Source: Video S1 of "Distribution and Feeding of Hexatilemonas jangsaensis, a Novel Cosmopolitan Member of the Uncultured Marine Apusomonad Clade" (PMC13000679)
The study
The authors isolated a small heterotrophic flagellate (strain MHF056) from the surface water/sediment interface of a Korean beach, grew it in seawater medium with bacteria as food, and examined its form, behaviour, 18S rRNA gene phylogeny and distribution. Apusomonads are bacteria-eating protists with two flagella, known for gliding along surfaces; the anterior flagellum lies in a sleeve and together they form the 'proboscis'.

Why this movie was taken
It is part of the basic light-microscopy description of living cells. Culture was placed on a glass slide under a coverslip. There is no stain, fluorescent marker or experimental treatment; grey levels come from the optics only. Left panel, labelled DIC: differential interference contrast. Right panel, labelled Ph: phase contrast. The panels show different fields and cells. The small particles in the background are not identified. White scale bar in each panel 5 µm. No clock is printed, and the frame interval and playback speed are not stated.

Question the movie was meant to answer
How do living cells of this strain move, and what do their body shape and projections look like as they do so?

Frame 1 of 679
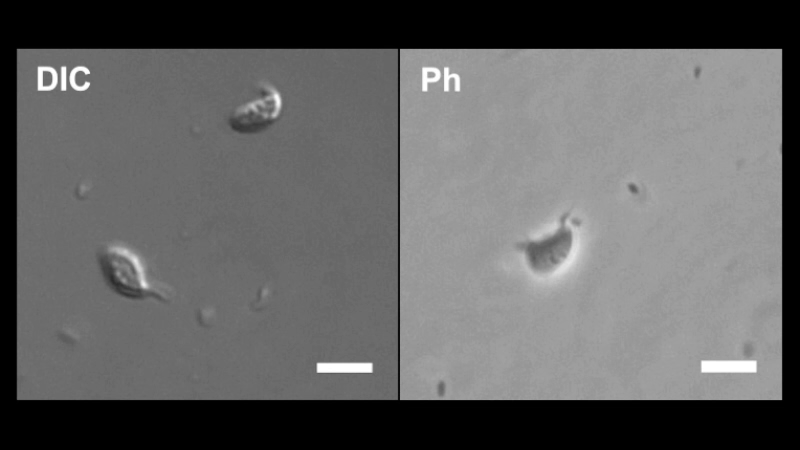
These are single-celled predators of bacteria, each about 5 µm long, that live at the water–sediment interface. In apusomonads generally, a firm pellicle stiffens the back of the cell while the belly side stays pliable and can put out pseudopodia. The anterior flagellum beats inside its sleeve as the proboscis, sweeping ahead of the cell, and the posterior flagellum lies along the underside against the surface and is thought to drive gliding. The recording asks how this new strain moves, and which projections keep their form and which are remodelled as it does so.

At the start, the three cells already differ in outline. The phase-contrast cell is a half-moon, strongly convex on one side and nearly flat on the other, with a short stalk at one corner and a fainter projection at the opposite one. The stalk is probably the proboscis, but a single frame cannot separate it from a pseudopodium or fix the direction of travel. The small body beside its tip could be a bacterium or part of the projection itself. In DIC, one cell is spindle-shaped and tapers into a thin process, while the other is bean-shaped with a hooked end; both have granular interiors, possibly food vacuoles and other organelles. Differences in viewing angle may explain part of this variety.

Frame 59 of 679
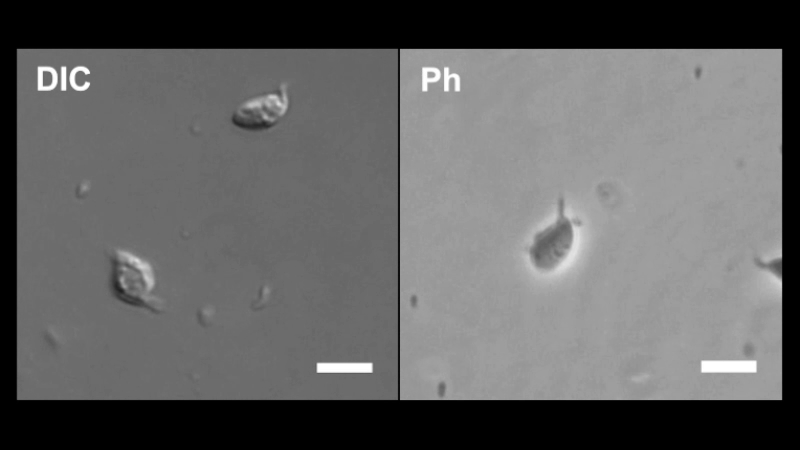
The cells are sweeping their front projections while barely moving forward, so proboscis beating here is not tied to travel. In the phase-contrast cell the stalk curls, stands upright, leans across the flat side and swings upright again, keeping its base at one corner. This back-and-forth supports its identity as the proboscis, probably bent by dynein in the enclosed flagellum. The small body beside it holds its place while the stalk swings, so it is not the stalk's tip; it may be an attached bacterium or another projection.

The projection at the opposite corner shortens until only a nub remains, and the half-moon becomes a fuller oval. That could be withdrawal of a pliable, actin-based pseudopodium, or the cell rolling. Both DIC cells also swing their processes; one changes from bean-shaped to oval, the other broadens and shifts about 1 µm.

Another cell enters the phase-contrast field process first, consistent with gliding behind its proboscis.

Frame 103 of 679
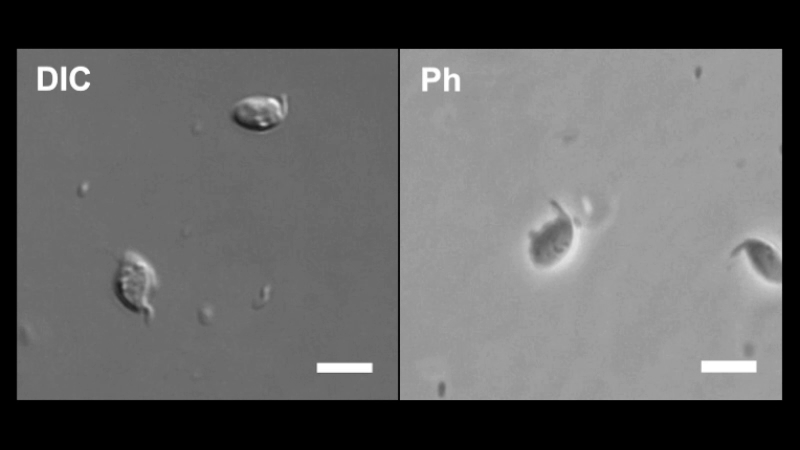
The newcomer in phase contrast now shows gliding and turning together. It advances about 2 µm front end first while its long axis swings to a new heading, and its outline holds smooth, as a firm pellicle would allow. Its proboscis flips from one side of the front to the other, folds back beside the body, then reaches out again. During the turn it points away from the new heading, so it does not simply lead the cell round; the posterior flagellum against the glass probably provides the thrust.

The neighbouring cell repeats its hook, lean and upright strokes while creeping only about 0.4 µm, so vigorous beating brings little travel. A rod-shaped particle, perhaps a bacterium, nears its proboscis. It lies in another focal plane and no contact or capture is visible, so drift and a current from beating both remain possible.

Both DIC cells also keep sweeping nearly in place, and the upper one's front swings by about 20°. The lower one narrows and gains a shoulder along one flank, through reshaping of its soft side or rolling. A faint, fine thread also comes into view at its rear, possibly the trailing posterior flagellum.

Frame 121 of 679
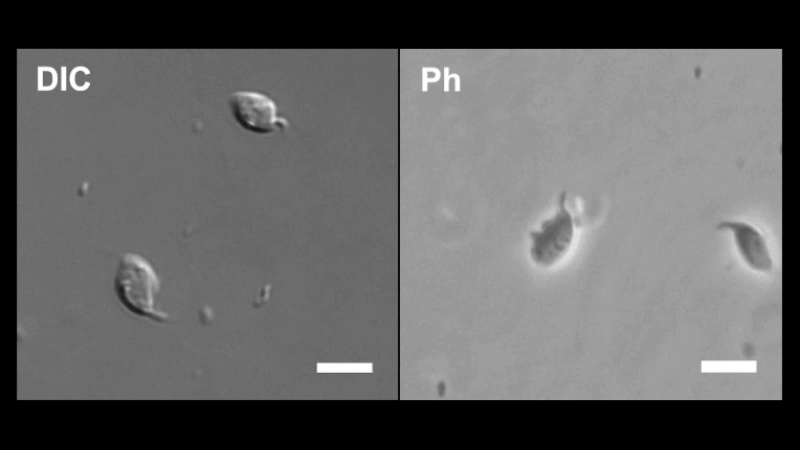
The newcomer in phase contrast is now gliding steadily with little further turning: it advances just under 2 µm front end first, bringing its whole body, about 5 µm long, into view. Its proboscis swings from the side to upright and back about twice on the way. The body keeps its smooth spindle shape while only this appendage bends, as expected if a pellicle stiffens the cell and dynein drives the enclosed flagellum. No flagellum is resolved behind it, so posterior-flagellum thrust remains an inference.

Its neighbour still beats while creeping only about 0.2 µm. Several blunt lobes persist along its flat flank, a contrast with the glider that could reflect pliable ventral cytoplasm or a different viewing side. The rod-shaped particle comes closer and lingers beside the proboscis base, still in another focal plane; no capture is visible, and drift or a current from the beat could have brought it there.

In DIC, the upper cell pivots almost in place. Its front swings roughly 30°, which carries the hooking proboscis to the other side of the cell's old heading, so it can reorient without travelling. The lower cell extends its own proboscis outward and loses its shoulder, so that contour was transient, through reshaping or rolling.

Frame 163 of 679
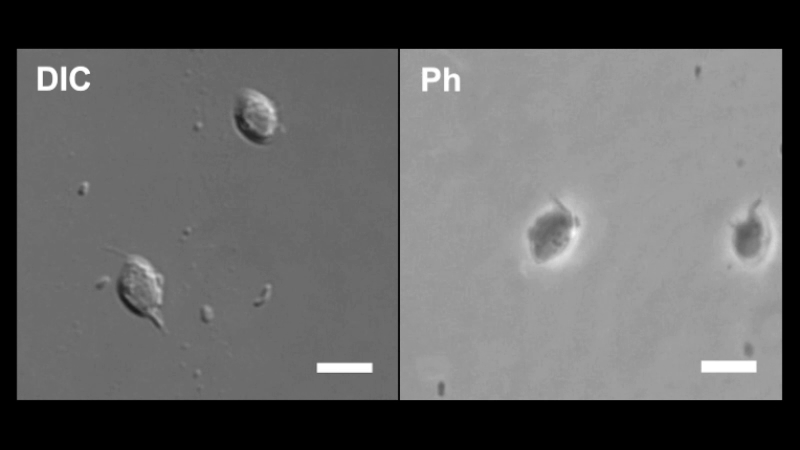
The phase-contrast glider has stopped advancing and changed form: its tapered rear thins to a short strand and is lost, and the 5 µm spindle becomes a blunt oval about 4 µm long, mostly in one quick step. Its proboscis keeps beating, and a short second projection appears at the front corner, possibly a pseudopodium. Cytoskeletal reshaping or rolling onto another face could explain this; either way, the spindle was not a fixed, pellicle-held shape.

In DIC, the lower cell's fine rear thread, faint before, sharpens to about 2.5 µm as focus shifts. It is probably the trailing posterior flagellum, although a thin pseudopodium remains possible. It barely moves while the proboscis sweeps, so the two appendages behave differently. A rounded lobe swells from one flank, probably ventral cytoplasm, and a nearby rod, perhaps a bacterium, turns without visible capture.

The upper DIC cell goes on pivoting in place, its front swinging roughly another 40°. The phase-contrast neighbour creeps about 0.5 µm proboscis-first as its flank lobes become less distinct. The out-of-focus rod slides from its proboscis base along its convex back. Nothing shows the rod being taken in, and its focal plane makes passage over or under the cell likely.

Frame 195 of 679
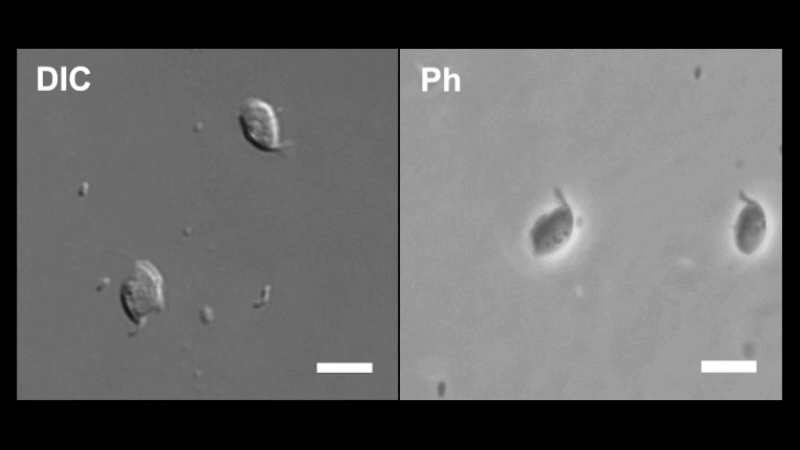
The phase-contrast cell that had been gliding is still parked, and it regains length from about 4 to 5 µm. Its rear moves little while the front draws out toward the proboscis base, so the blunt oval was a reversible state. Cytoskeletal extension of a pliable front would fit, though a roll or tilt could also reveal a longer profile. The proboscis repeatedly stands upright and folds to one side throughout, so beating continues without travel.

The fine second projection holds its place as the front extends past it, which makes it a flank projection rather than one at the very front. It fades only at the end, when nearby particles also change focus, so retraction is unproven. The same caution applies to the lower DIC cell's thread, which stays extended while the proboscis folds under the body and re-emerges, then fades to a trace as focus shifts.

The upper DIC cell, its pivot over, begins to creep along its new heading, by somewhat over 0.5 µm. The phase-contrast neighbour creeps less. It has now slid past the particle on the glass beside it, which began next to its proboscis and lies along its back; the particle is not ingested.

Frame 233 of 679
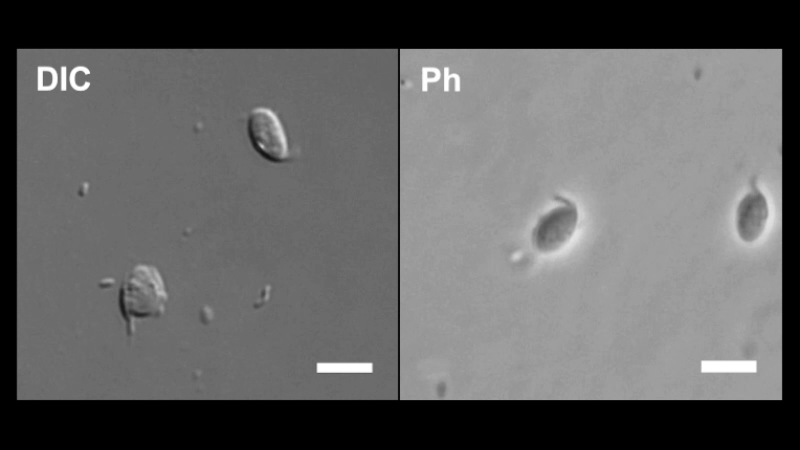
Two cells now glide forward proboscis-first, a third creeps and the fourth stays put, so all four beat their proboscides but convert very different amounts of that activity into travel. The parked phase-contrast glider moves again, its front and rear each advancing about 1 µm while its length barely changes: this is translation, not further stretching. Its proboscis goes through upright, folded and sideways positions without an obvious matching lurch, which fits separate thrust, probably from the posterior flagellum, though that remains unseen. The upper DIC cell also advances about 1 µm, picking up from its earlier creep.

The lower DIC cell broadens around the proboscis base, which ends up at one corner of a blunt front. Spreading of pliable ventral cytoplasm or rolling would explain this.

The other phase-contrast cell creeps about 0.5 µm and becomes smoother along its flank. An out-of-focus rod crosses past it while fixed particles hold still, so it is probably a swimming bacterium. Another small body lingers at the cell's rear, but no engulfment is visible.

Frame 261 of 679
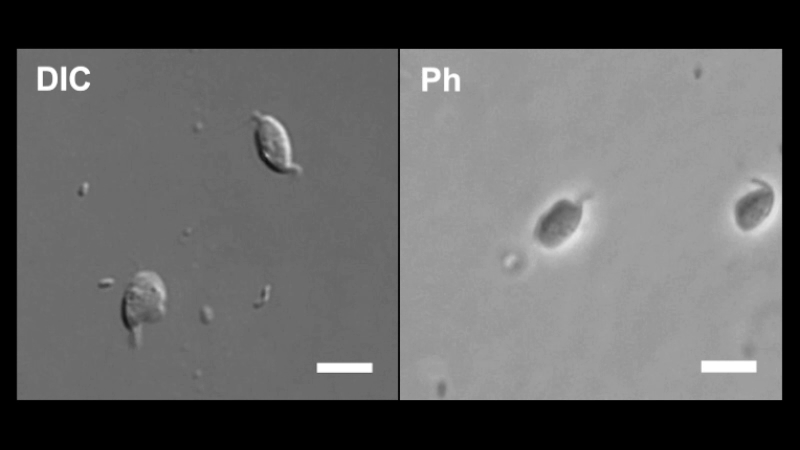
Gliding and steering carry on while the proboscides beat. The phase-contrast glider swings its long axis roughly 30–40° to a new heading, mostly in the middle of the interval, while travelling less than 1 µm. Its proboscis points to both sides during and after the turn and ends arched back across the front, so no single stroke direction sets the heading. The posterior flagellum or uneven grip on the glass probably steers, but neither is visible. The body goes from oval to a shape tapered toward the proboscis base, through reshaping or rolling.

The upper DIC cell glides about another 1 µm proboscis-first, and a short projection becomes distinct at its rear. This could be the posterior flagellum's free tip or a trailing pseudopodium drawn out as the cell advances.

The lower DIC cell's proboscis folds and re-extends beside a rounded front lobe. The phase-contrast neighbour still sweeps almost in place; the small body behind it moves farther away, arguing against engulfment.

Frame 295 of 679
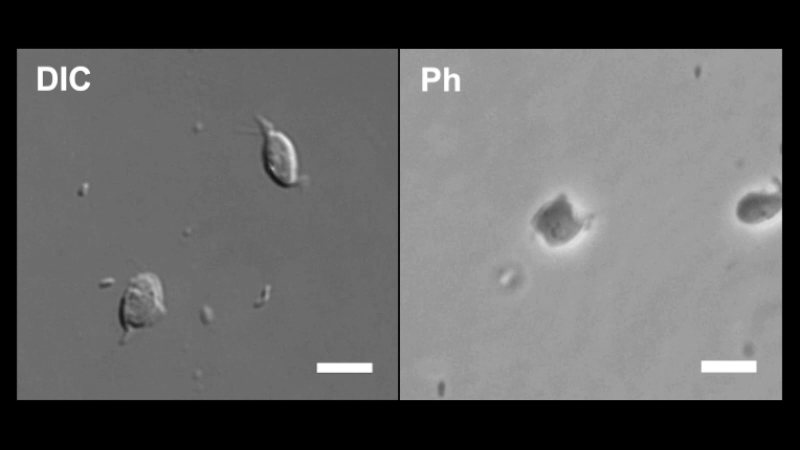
The DIC upper cell keeps gliding while its tail end lags, which suggests soft cytoplasm is being drawn out against the glass. Its body advances a little over 1 µm toward the beating proboscis, but the rear tip follows only about half as far, so the short rear projection becomes a tapered tail with fine threads splaying from it. Adhesive, actin-based trailing pseudopodia would explain this; one thread may be the posterior flagellum. This strengthens the trailing-pseudopodium reading over a flagellar tip alone.

The phase-contrast glider turns roughly another 30° with its rear nearly fixed. It first shortens to an angular, almost round form, then quickly stretches into a teardrop toward the proboscis, reaching the field edge. This is therefore pivoting and front extension, or rolling, rather than clear translation.

Its neighbour pivots the same way: its proboscis base swings through roughly 30° about a nearly stationary body, bringing the proboscis up to the small particle beside it. At the same time its margin rises into several pointed corners, with a hollow next to the proboscis, probably ventral pseudopodia or a rolled ventral face. The lower DIC cell's proboscis folds and re-extends again without travel.

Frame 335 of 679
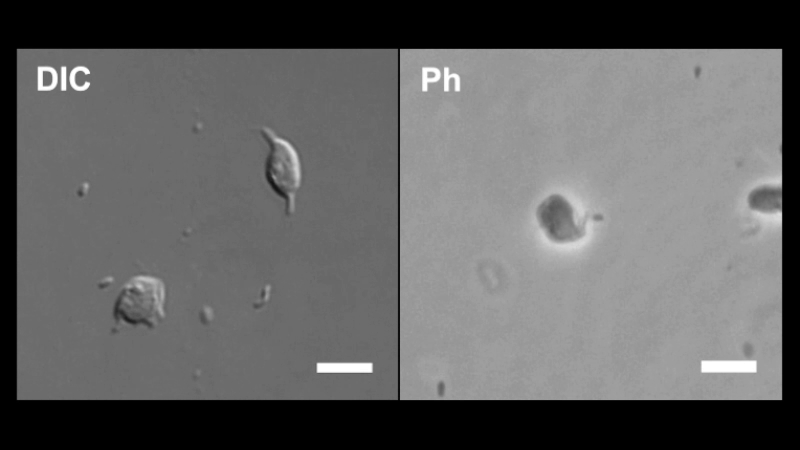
Forward travel resumes in two cells, and this time their rear ends come along. The upper DIC cell advances nearly 1 µm while its proboscis sweeps, and its tail tip, which had lagged, follows by about 1 µm. The splayed threads merge or fade, leaving mostly one tapered tail. Weakened adhesion and partial retraction of trailing pseudopodia would fit, although the posterior flagellum could form part of that tail. The phase-contrast glider's rear also advances about 1 µm as the cell leaves the field, with a small turn, so it is now translating.

Its neighbour goes on pivoting in place, its front swinging roughly another 35°, and loses its pointed corners to become a smooth oval with a notch at the proboscis base. Those corners were therefore transient, through withdrawal or rolling. The proboscis tip repeatedly comes up against the small body beside it, which ends nearly 1 µm farther out. The beat may be pushing it, or a fine tether may join them; ingestion is not seen.

The lower DIC cell sweeps its proboscis across a broadening front that gains short points, possibly ventral pseudopodia.

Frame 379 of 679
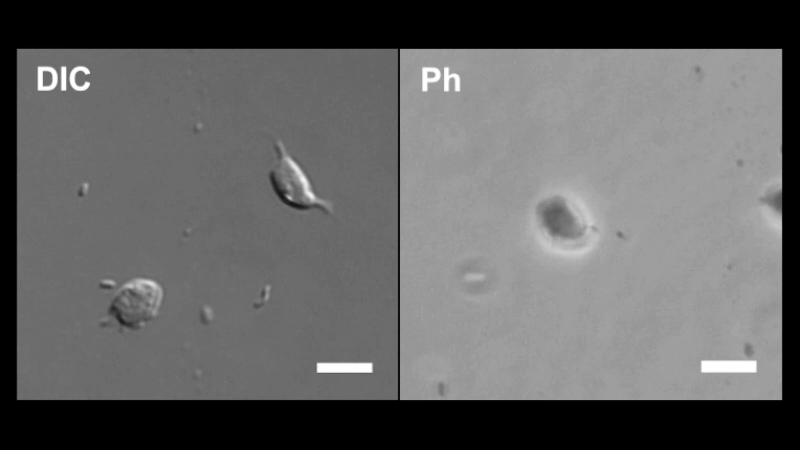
The upper DIC cell is now gliding and steering while it trails a fine thread. Its body advances about 2 µm proboscis-first, its fastest stretch so far, and turns roughly 20°, and the tapered tail follows. A faint thread still reaches back to about where the tail tip was, as a sticky trailing pseudopodium would when drawn out, though the posterior flagellum is also possible. The phase-contrast glider moves about 1 µm farther out of the field, and its blunt rear becomes pointed, probably by similar drag or by rolling.

Its neighbour's proboscis extends to the small body that has long sat beside it. The body is displaced about 2.5 µm outward, then stays still while the proboscis folds and sweeps. It is therefore probably a separate particle, pushed or released, and neither an appendage nor held on a tether; it was not eaten.

The lower DIC cell draws into a wedge toward its proboscis, then rounds up, losing most of its front points. This again fits reversible reshaping or rolling.

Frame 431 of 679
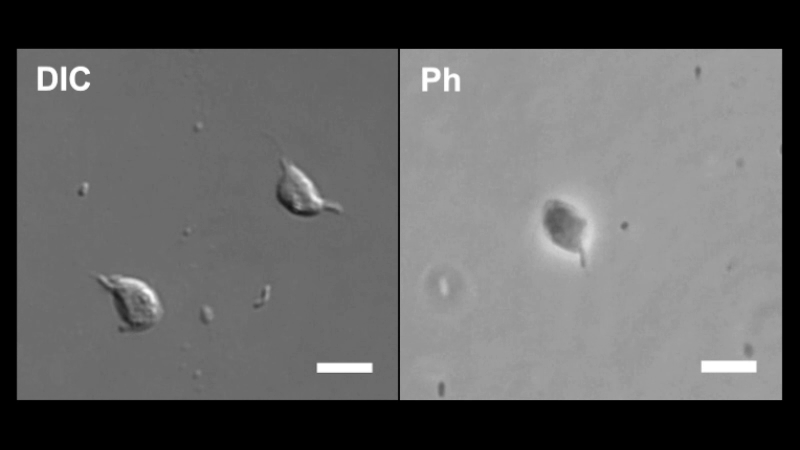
The lower DIC cell turns sharply in place and its front meets a bacterium-like rod. The rod had lain beside it for a long time; as the front swings through roughly 80°, the rod tilts, comes to rest against the proboscis base and then shifts with the beating proboscis. It therefore seems to be held loosely or pushed, but it stays outside the cell. During the turn the far side forms an angular edge, through rolling that exposes a fold of the pellicle or spreading of ventral cytoplasm. All four cells have now made a large turn, and all in the same sense as viewed, which suggests a built-in asymmetry, perhaps in how the flagella are set.

The phase-contrast glider has left the field, its pointed rear going last. The upper DIC cell keeps gliding, about 0.7 µm proboscis-first, and broadens from a spindle to a teardrop. Its fine thread stays behind the tail and moves along with it while the proboscis swings, so it is probably passive, either a drawn-out pseudopodium or the posterior flagellum.

In the remaining phase-contrast cell, the extended proboscis curls sideways and the released particle shifts about 1 µm the same way, without visible contact. Flow from the stroke may have moved it, but later strokes do not. The front becomes blunt, with a corner beside the proboscis.

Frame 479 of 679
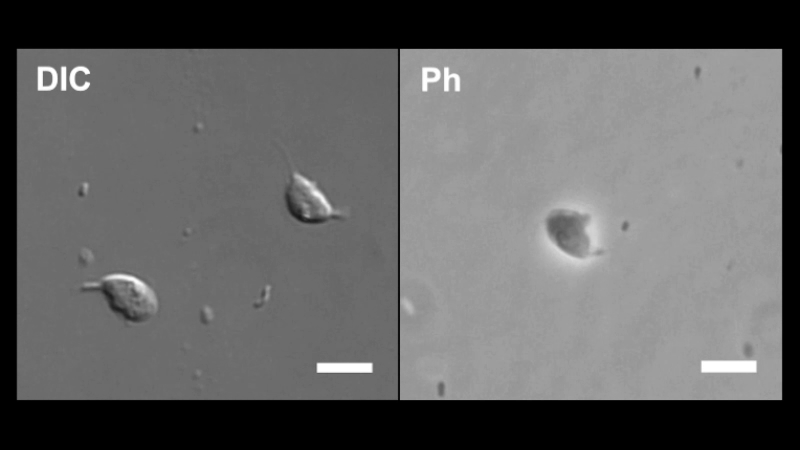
The lower DIC cell carries the rod against its proboscis for most of this interval and then loses it without feeding. The rod swings with the beating proboscis, staying at its base, until one outward stroke late in the interval leaves it about 2 µm away and out of focus. Contact with the proboscis is therefore not enough for capture; the stroke may even have thrown the rod off. Meanwhile the cell creeps a little under 1 µm proboscis-first and changes from an angular teardrop to a smooth oval. Its edge opposite the proboscis withdraws or rolls from view, so it was not a permanent ridge.

The other two cells also creep. The upper DIC cell pauses, then moves about 1 µm late in the interval. Its fine thread lengthens only slightly, to over 3.5 µm, and its tip comes along by about 1 µm, so lasting adhesion there is unlikely. The phase-contrast cell moves nearly 1 µm. Its flank corner sharpens opposite the alternating proboscis, leaving a concave face between them, probably through ventral reshaping or rolling.

A long, wavy swimmer, probably a bacterium, crosses most of the DIC field in less than half the interval. Neither cell visibly responds, underlining how slow their gliding is.

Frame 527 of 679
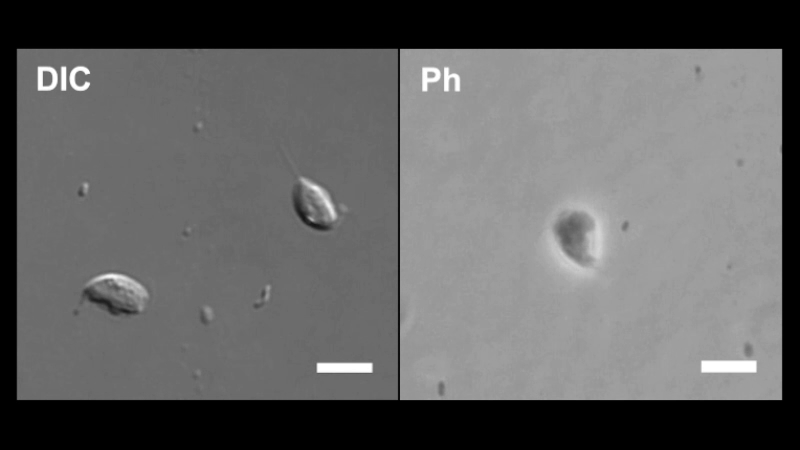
All three cells keep creeping proboscis-first, and two now show the same asymmetry: a smooth convex back and an uneven opposite face. The lower DIC cell makes its clearest advance. Its front moves about 1.5 µm and its rear nearly 1 µm, so it both travels and lengthens, changing from an oval to a half-moon with a notched flank. Its proboscis points forward at first, then quickly folds toward that notched side. In phase contrast, the cell shifts a little over 0.5 µm and its concave face breaks into small lobes that partly smooth out as the body narrows. A firm dorsal pellicle over reshaping ventral cytoplasm would explain both, though rolling could contribute.

The upper DIC cell advances slightly under 1 µm. Its thread keeps roughly the same length and its tip again follows.

The rod released earlier by the lower DIC cell waits near its front, then blurs and drifts back toward the proboscis base just as the proboscis folds down, and is lost from view. A current drawn in by that stroke would fit, as would swimming or passage over the cell. No capture is visible.

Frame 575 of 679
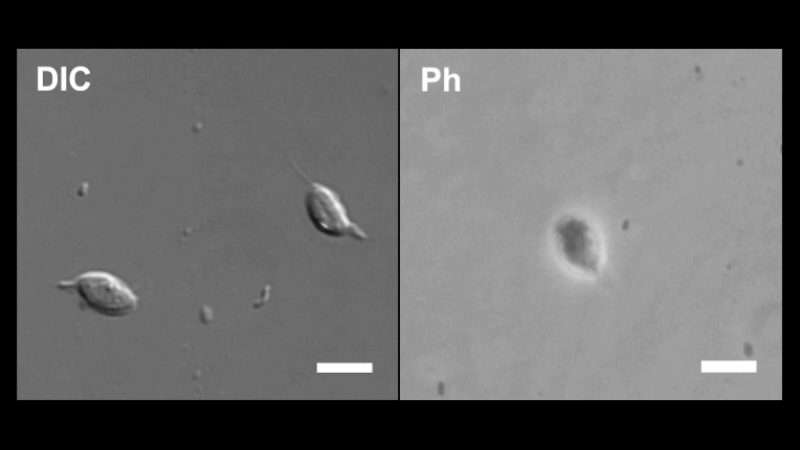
All three cells keep creeping, the two DIC cells about twice as far as the phase-contrast one, although every proboscis goes on beating; travel is again not set by beating alone. The upper DIC cell advances about 1 µm or slightly more as its proboscis goes from curled to straight and through further bends. At several moments a fine filament runs on beyond the thicker stalk, probably the anterior flagellum's free tip emerging from its sleeve; this is the clearest sign here that the proboscis is a composite structure. The trailing thread keeps its length and alignment and is towed along, making firm anchorage at its tip unlikely and leaving the posterior flagellum a strong candidate.

The lower DIC cell also advances roughly 1 µm, folding and re-extending its proboscis about twice. Its notched flank fills out, leaving a smooth oval. The phase-contrast cell's concave face likewise becomes convex as the cell moves about 0.5 µm. Pliable ventral cytoplasm refilling these hollows would explain both, though rolling could hide them; either way, the notches were temporary.

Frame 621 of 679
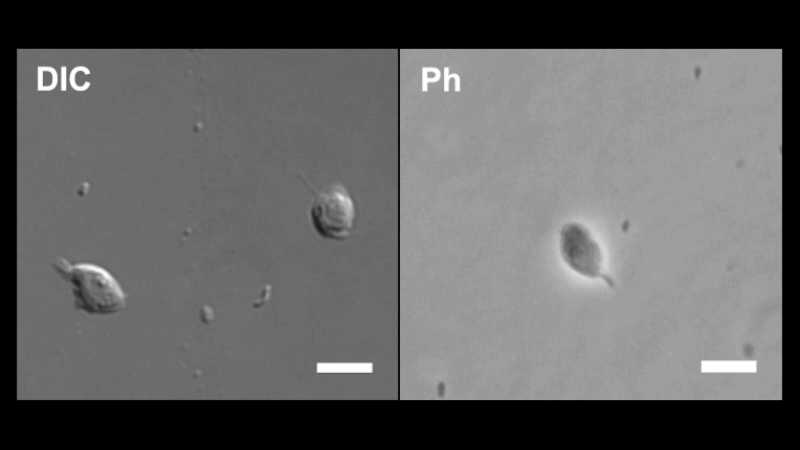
The upper DIC cell stops gliding in a straight line, pivots and turns a much broader face to view. Its front swings roughly 45°, in the same sense as the earlier large turns, with the proboscis base carried round and the proboscis folding over the front. Its teardrop body becomes nearly round, about 4 µm across instead of 3, mostly in one quick phase late in the interval. A ring-like body, perhaps a vacuole, and a rim around the cell emerge together, so rolling that exposes the pellicle's margin seems likelier than rounding alone, though both could contribute. The trailing thread keeps its heading through the pivot but now meets the cell at the flank, inside that rim, with less of it exposed. Emergence from the underside favours the posterior flagellum over a drawn-out tail pseudopodium.

The lower DIC cell turns roughly 15° as its rear advances about 1 µm but its front barely does, shortening the body; an uneven lobe bulges beside the proboscis, probably ventral cytoplasm.

The phase-contrast cell creeps about 0.5 µm, still beating. Its smoother, narrower outline coincides with a focus change, so reshaping is uncertain.

